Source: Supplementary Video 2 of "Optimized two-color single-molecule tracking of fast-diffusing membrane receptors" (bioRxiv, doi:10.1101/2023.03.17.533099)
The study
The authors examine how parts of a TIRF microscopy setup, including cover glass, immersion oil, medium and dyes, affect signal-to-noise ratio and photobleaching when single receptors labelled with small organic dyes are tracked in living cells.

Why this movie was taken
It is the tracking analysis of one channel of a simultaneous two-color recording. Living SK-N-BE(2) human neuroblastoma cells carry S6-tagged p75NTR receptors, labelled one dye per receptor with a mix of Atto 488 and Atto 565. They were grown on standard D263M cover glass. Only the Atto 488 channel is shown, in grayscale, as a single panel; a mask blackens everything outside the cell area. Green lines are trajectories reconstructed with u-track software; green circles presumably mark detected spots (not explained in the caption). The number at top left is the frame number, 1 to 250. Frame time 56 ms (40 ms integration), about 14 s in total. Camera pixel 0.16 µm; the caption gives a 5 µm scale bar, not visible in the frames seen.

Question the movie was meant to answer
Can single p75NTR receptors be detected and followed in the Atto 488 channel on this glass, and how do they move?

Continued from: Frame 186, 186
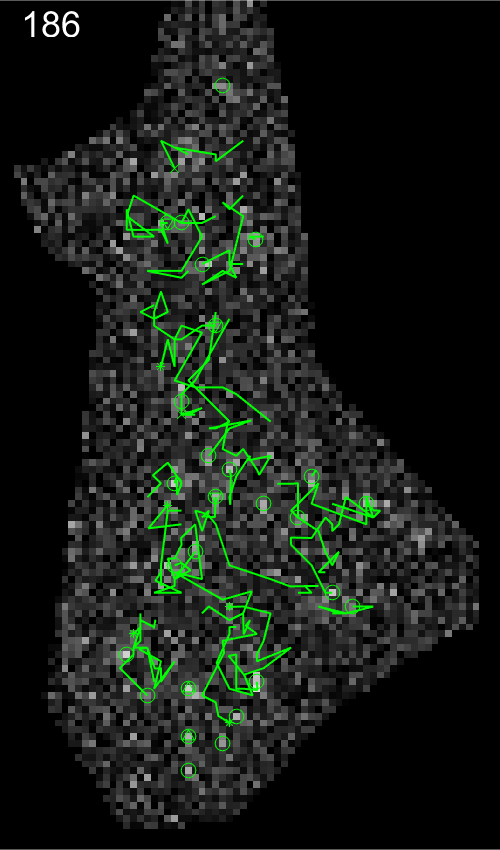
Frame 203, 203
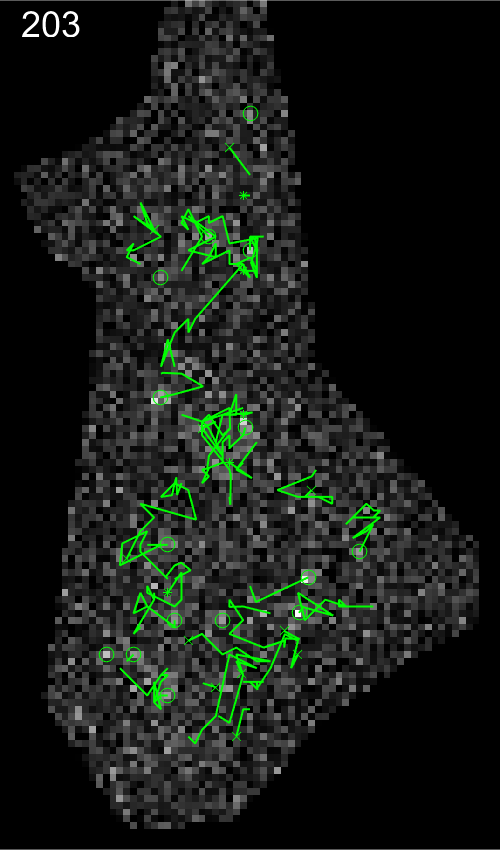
Labelled p75NTR keeps wandering without a shared direction, and its densest local patch is now in the middle of the cell. Over the second half of this 0.95 s, paths overlap there across about 1 by 2 µm, and a bright signal appears partway through. Weak binding or cortical actin could slow receptors, but several detections share the patch at once, so overlap and swapped identities are the likelier cause.

Near the right margin of the upper cell, detections recur within about a micrometre for roughly 0.45 s, a candidate for brief slowing. A path from the zone below goes undetected for four frames, then is resumed about 1.6 µm away at this margin. A receptor at the earlier rate would rarely travel so far in 0.28 s, and detections were already present at the margin, so a false join is likely. Between body and lobe, the path that reversed is largely gone, and two bright detections end about 0.9 µm apart, giving no sign of stable pairing.

The cluster of lower-end detections vanishes within about 0.3 s, as noise or brief blinking would. Only about 15 circles remain, which may mean bleaching, though earlier single-frame dips recovered.

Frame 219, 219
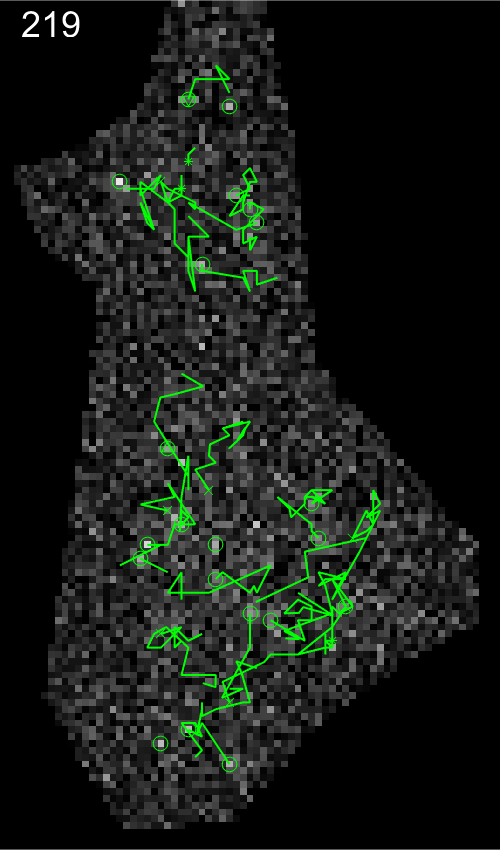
Labelled p75NTR keeps diffusing, and the mid-cell patch thins without clearing until the end. Overlapping paths fade during the second half of this 0.9 s, partly because older trails expire, yet a detection lies in the patch in nearly every frame until the last, when none does. For about 0.6 s some recur within roughly half a micrometre, so brief slowing of one receptor is possible, although neighbours within a micrometre allow turnover.

Between body and lobe, two detections about half a micrometre apart give way to one bright patch roughly 0.1 s later. By the end, the nearest detections are separated by about a micrometre. Random crossing would suffice, although a link of about 1.6 µm leading into this encounter makes the identities doubtful.

Near the lobe's lower margin, detections recur within about 0.6 µm for over half a second, at the place where they clustered about two seconds earlier. Cortical actin or a weak partner could slow receptors there, and neighbouring tracks make turnover possible too. The upper cell's right margin also stays occupied, but with three detections now within about 0.8 µm, prolonged holding of one receptor is uncertain.

Circles recover from about 15 to 21, so the recent low does not establish irreversible bleaching.

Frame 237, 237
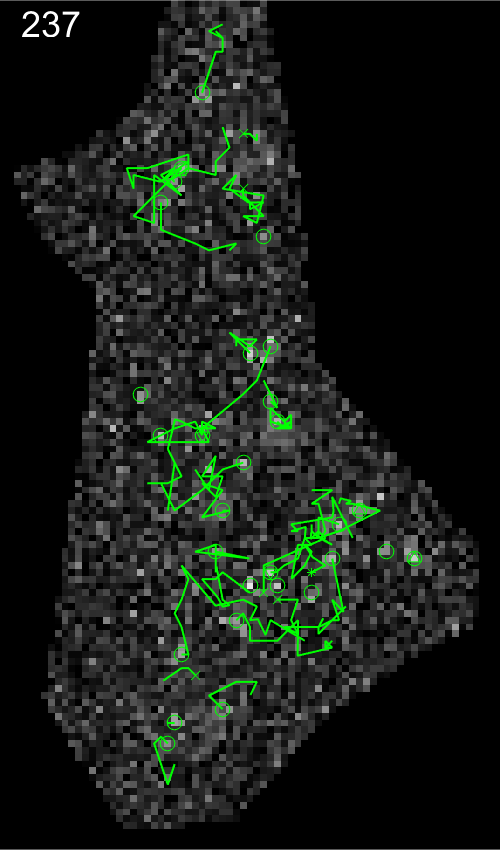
P75NTR remains mobile, and one of the better-isolated tracks runs through the narrow top of the cell. A receptor there first stays nearly in place for about 0.2 s, then drifts about 1.5 µm toward the body over the next 0.3 s. Uneven steps like these fit diffusion or release from brief slowing, although the last link, near 1 µm, is less secure.

At the junction of upper body and right lobe, detections recur within about 0.6 µm for roughly 0.67 s. Cortical actin or a weak partner could slow a receptor, but neighbours come close midway, so turnover remains possible. Both previous candidates loosen: the upper cell's right margin and the lobe's lower margin stay occupied for most of this second, but their compact paths end without current detections.

New detections refill the sparse zone between path groups, again arguing against a barrier, though the 1.7 µm link from there to the mid-body is doubtful. Circles drop to 11 just before the close, the fewest so far, then jump to 29 one frame later while the cell's overall fluorescence stays level. Receptors cannot bleach and recover like that, so the dip shows how many detections hover at threshold.

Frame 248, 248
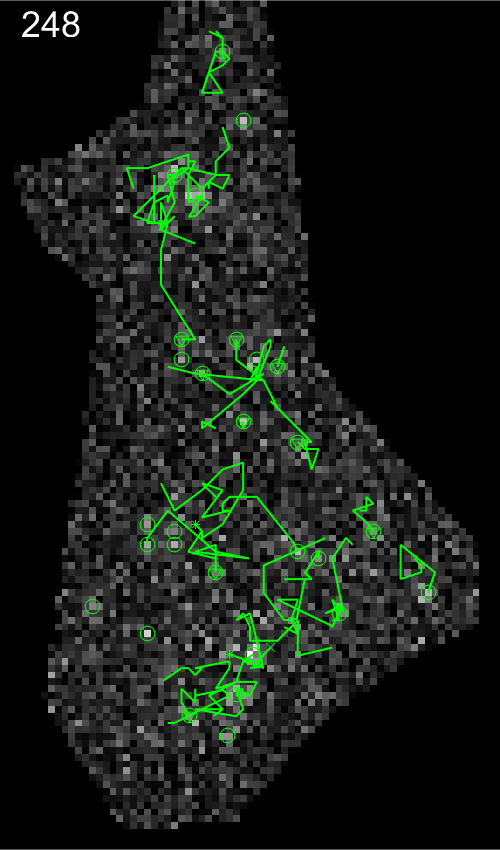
P75NTR remains mobile near the end of the recording. At the narrow top, the drift toward the body that I noted reverses: within two frames the path turns back by about 0.6 µm, and after short detection gaps it stands roughly 1 µm back up. If this is one receptor, diffusion fits better than directed transport.

In the lower body, a signal that brightens intermittently recurs within about 0.7 µm for roughly 0.5 s. Cortical actin or a weak partner could slow a receptor there, but close neighbours again permit turnover. The junction of upper body and lobe loses its compact path, and the upper cell's right margin empties, so neither shows a lasting trap.

Detections again fill the zone between path groups, although the roughly 1.5 µm link reaching it from above is doubtful. Four pathless circles packed within about 0.7 µm are probably noise. About 28 remain after nearly 14 s, against 23 initially: detection persists, but neither individual dye survival nor lasting confinement is established.

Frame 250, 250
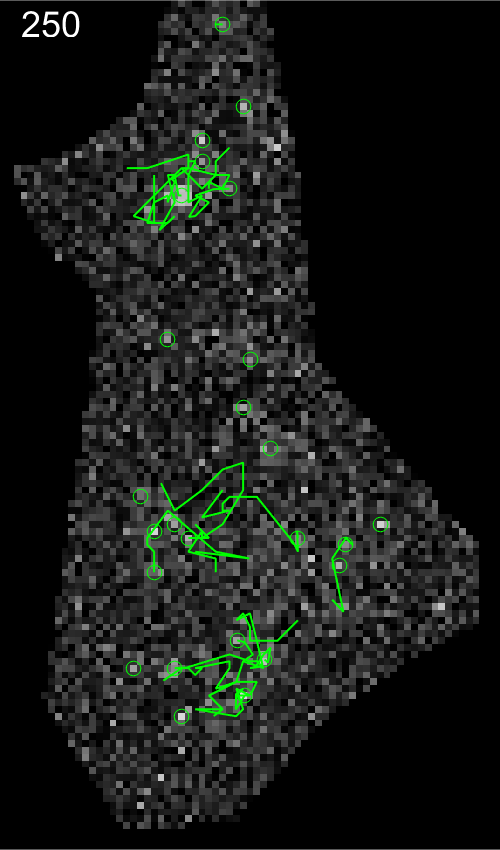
Labelled p75NTR ends the movie still detectable and mobile, but the last 0.11 s shows how unreliable individual detections are. The zone between path groups loses all its circles, then regains four pathless ones a frame later; overall, circles fall from 28 to 16 and return to 25. Receptors could not plausibly all bleach or leave together, so missed detections and noise are likelier. The paths vanish at once probably because a lapsed track has no later frames left to resume it.

At the upper-left protrusion's base, a bright signal more than doubles and stays bright while shifting less than 0.5 µm. Overlapping receptors would explain the brightness; slowing by cortical actin or a partner is also possible. The lower-body signal dims, though detections remain nearby. At the narrow top, detections shift about 0.6 µm farther from the body, but two neighbours midway leave identity open.

Over the whole movie, mean squared displacement rises almost in proportion to time up to about half a second, equivalent to roughly 0.6 µm²/s, and the fluorescence fluctuations spread at the same rate without any tracking. That favours mostly undirected, fast diffusion with possible brief slowing, without establishing lasting traps or stable dimers.

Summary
P75NTR is a single-pass neurotrophin receptor that moves within the plasma membrane, where partners, cortical actin or endocytic structures can slow it. Each labelled receptor carries one dye, so a track ideally follows one molecule until its dye bleaches or it leaves the illuminated membrane.

At the start, 23 detections were scattered over about 110 µm² of adherent membrane. By about 1 s (frame 18), paths turned back and forth without a shared direction, and this continued to the end. One path moved about 1 µm from the upper-left protrusion toward the body around 4–4.5 s (frames 69–80). Another, between body and lobe, reversed around 10 s (177–186). Compact sites formed and dispersed: lower left at about 3–6 s, the body–lobe junction at 5.5–7 s, and the lobe tip at 8.5–10 s. Detections fluctuated between 11 and 33 per frame, averaging about 24.5 over the first 50 frames and 22 over the last 50, a decline of roughly 10% that slow bleaching could explain.

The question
The movie answers it partly. Single p75NTR signals can be detected and followed over short periods, such as the protrusion path (69–80) and the narrow-top path (226–248). They move fast and without net direction: mean squared displacement rises almost linearly to 0.56 s, giving about 0.6 µm²/s. The fluorescence fluctuations themselves spread at the same rate without any tracking, also in the paired Atto 565 channel of this cell, so the mobility is not just a product of linking. Earlier work by others describes p75NTR as a fast-diffusing monomer (title cited in PMC7426934).

Long tracks are less secure. Nearly all links over 1 µm bridge missed detections, and those of 1.5–2 µm (29, 50, 203) are often probably false joins. Circles vanish and return within a frame or two (236–237, 248–250), so detection is near the noise limit and a steady count does not show dye survival. Drawn trails cover only about 1.1 s, so a vanished path need not mean a lost receptor. The movie alone does not give a confined fraction or the effect of D263M glass.

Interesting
1. Two places hold receptors more than expected. At the lobe tip, one path stayed within about 0.8 µm for 1.3 s (152–176), where free diffusion would usually spread about 1.8 µm. At the lobe's lower margin, a spot 0.7 µm across was occupied in about a third of all frames (early, then mainly 161–249), against about an eighth for a typical interior spot. Weak binding, actin corrals or endocytic structures could slow receptors; the cell edge, turnover and chance also fit. Confidence is low to moderate. Co-imaging actin and clathrin, perturbing actin and comparing with simulated diffusion would test this.

2. Receptors often come close and then separate, as in the lower body (50–58) and between body and lobe (203–219). This could be random crossing or transient association; I favour crossing. The simultaneous Atto 565 channel could show whether two receptors move together for longer than chance predicts, with a monomeric membrane protein as control.

3. Detections are few in the outer protrusion and at the lower end. This is probably largely an edge effect: almost none fall within 0.8 µm of the mask border anywhere, and the same holds in the Atto 565 channel and in a recording on another glass. Fluorescence also falls toward the border, so scarcer receptors or membrane lifting from the glass may contribute. A uniform membrane dye, an illumination map and analysis with a wider mask would separate these.

